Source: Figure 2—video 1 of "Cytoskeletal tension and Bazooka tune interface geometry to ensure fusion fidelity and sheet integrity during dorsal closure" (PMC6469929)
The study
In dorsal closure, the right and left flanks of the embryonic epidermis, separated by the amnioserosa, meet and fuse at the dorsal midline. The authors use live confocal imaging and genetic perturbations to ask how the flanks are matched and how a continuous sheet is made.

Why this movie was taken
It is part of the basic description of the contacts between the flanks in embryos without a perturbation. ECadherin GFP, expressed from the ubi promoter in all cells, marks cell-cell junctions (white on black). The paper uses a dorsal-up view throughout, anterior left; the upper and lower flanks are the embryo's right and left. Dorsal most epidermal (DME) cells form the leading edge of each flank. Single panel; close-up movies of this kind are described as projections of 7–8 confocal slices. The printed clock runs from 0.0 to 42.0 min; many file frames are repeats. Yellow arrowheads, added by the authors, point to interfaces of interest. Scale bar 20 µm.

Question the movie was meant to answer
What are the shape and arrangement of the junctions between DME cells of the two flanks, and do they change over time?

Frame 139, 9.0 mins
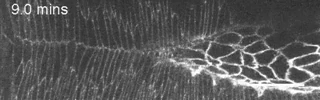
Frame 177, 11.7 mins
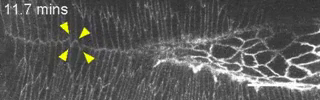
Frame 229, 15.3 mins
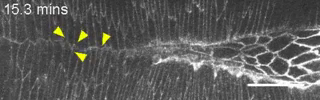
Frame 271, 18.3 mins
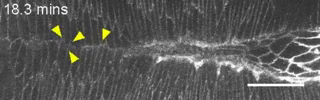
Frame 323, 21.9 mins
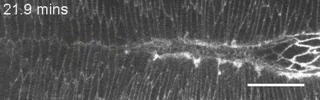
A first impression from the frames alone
DME seam goes from nearly flat, end-to-end contact to a lasting interlocked outline after adhesion is made. Frames: the seam is nearly flat around 3 min. A wedge forms at about 10 min and persists. A stretch that is straight at 17.7-18.3 min is arched by 20.7 min, and another folds between 32.7 and 33.3 min and stays folded to 42 min. Inference: junction shape is not set when cells first meet. Seam tension inherited from the actomyosin cable may hold it flat, then fall or be overcome by pull from lateral junctions. Each stretch may be timed by its age since fusion. Interlocking would lengthen the contact and could strengthen it or settle offset partners. Focus could exaggerate fine bends but does not easily explain their persistence on the same cells.

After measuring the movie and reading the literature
Straight fusion seam becomes interlocked after closure
When the two sides of a fly embryo's skin meet, the join is first nearly straight and minutes later bends into an interlocked line; this is the main result the source paper already reports, and in this movie it was clear at two of the three places named.

The cause of the folding was not tested: this movie has no myosin signal, no cuts and no z-stacks. What can be judged is shape, in one embryo.

During dorsal closure the epidermal flanks meet along a seam. The first reader saw it start nearly flat and become lastingly interlocked, and suggested that tension inherited from the actomyosin cable holds it flat.

The change is clear at 2 of the 3 sites named. At the arrowhead site, roughness was 0.4-0.5 px until 9 min and about 1.0-1.4 px afterwards, with 49 of 60 later time points above a contrast-matched noise control, against 3 of 27 before. The posterior neighbour went from 2 of 36 to 35 of 41 between 15 and 27.6 min. Their outlines repeated between time blocks for 7-10 min, so these are not random trace errors.

Several results go against the finding as written. The neighbour was already bent at 15-18 min. It partly flattened at 27.9-34 min (10 of 21) before bending again (24 of 27). The mean angle at the arrowhead site declined after 20 min. The third stretch showed no rise at 32-34 min (0 of 6) and only 13 of 27 later, although kinks are visible by eye at 33.3 min. It is first readable after a 43 px field jump and plane change at 27.6-27.9 min. A stretch further left bent in 27 of 30 time points and then flattened (4 of 14). One further right was rough in 31 of 31 from first sight, with no flat phase seen. So 'flat, then bent' is sound at two sites; 'lasting' and 'everywhere' are not.

One of five other movies, Baz GFP, shows the same sequence by eye. The other four gave no clean test.

The best explanation is the authors' own. The caption names the remodelling, Fig 2A appears to show this series, and the text describes straight contacts relaxing and interlocking about 15 min after fusion. Figs 5, 6 and 7 and supplements show interface angles, time to interlock and a scheme opposing tension and Bazooka. They also suggest that interlocking strengthens the seam and removes the need for exact matching. Weakened myosin (SqhAA) left more straight interfaces, so falling tension alone is too simple.

Timing by age is unproven: contact times are hidden, and the paper's interlock times spread over about 5-35 min. Apart from per-site traces in one embryo, nothing new is left, and I score it low.

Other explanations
1. Focus or projection change creates the folds: about 10% for sites 1 and 2, which bend within one continuous segment; about 30% for site 3, seen only after the plane change at 27.6-27.9 min. No z-stacks to settle it.
2. Dimming makes the trace rough: about 5% for sites 1 and 2; about 35% for site 3 at 40-42 min, where only 3/7 exceed the control.
3. Passive buckling under A/P compression: about 15%; A/P strain not measured. The paper's Bazooka and SqhAA results argue against it as the only cause.
4. Uneven cell ends present from first contact and revealed as haze clears: unlikely (5%) at sites 1 and 2, seen flat first; favoured by m160-190, which is rough in 31/31 time points at first sight.
5. A strict clock since fusion: about 20%. The paper gives about 11 min to bend and 16 min to interlock on average, but plots a spread of about 5-35 min.

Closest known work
PMC6469929 (source, opened, passages and figures): same movie, same change, same low-tension account, same suggested function. Left as new here: only a per-site roughness trace with a noise control in one embryo, and the temporary flattening of site 2; neither changes the biology. PMC5851697 (opened, keyword passages): seaming in Megaselia by microtubule-based protrusions; no post-fusion interlocking in those passages. PMC5339884, PMC7665897, PMC3994776: abstracts only, about making the seal or wound re-epithelialisation. The source cites germ-band work on Bazooka and myosin as its parallel; not opened.

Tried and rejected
First drift estimate gave a false +5 px jump at arrowhead frames; replaced by masked registration. First noise-control script failed; three-source version ran in a check. A larger control put no bent time point above its limits, because one source frame (95) contained an arrowhead and retraced at RMS 3.11 px instead of 0.27 (shown); rejected for that reason and replaced by 42 sources chosen by time window and absence of arrowheads, not by roughness. Site 3 before 27.6 min discarded: the trace follows amnioserosa haze. The 40 px profile m131-171 was not used for flatness because it includes a fixed step near m133. Zipper speed against fold speed dropped: first contact is hidden. Late Utrophin crops clipped and over-bright, not used.

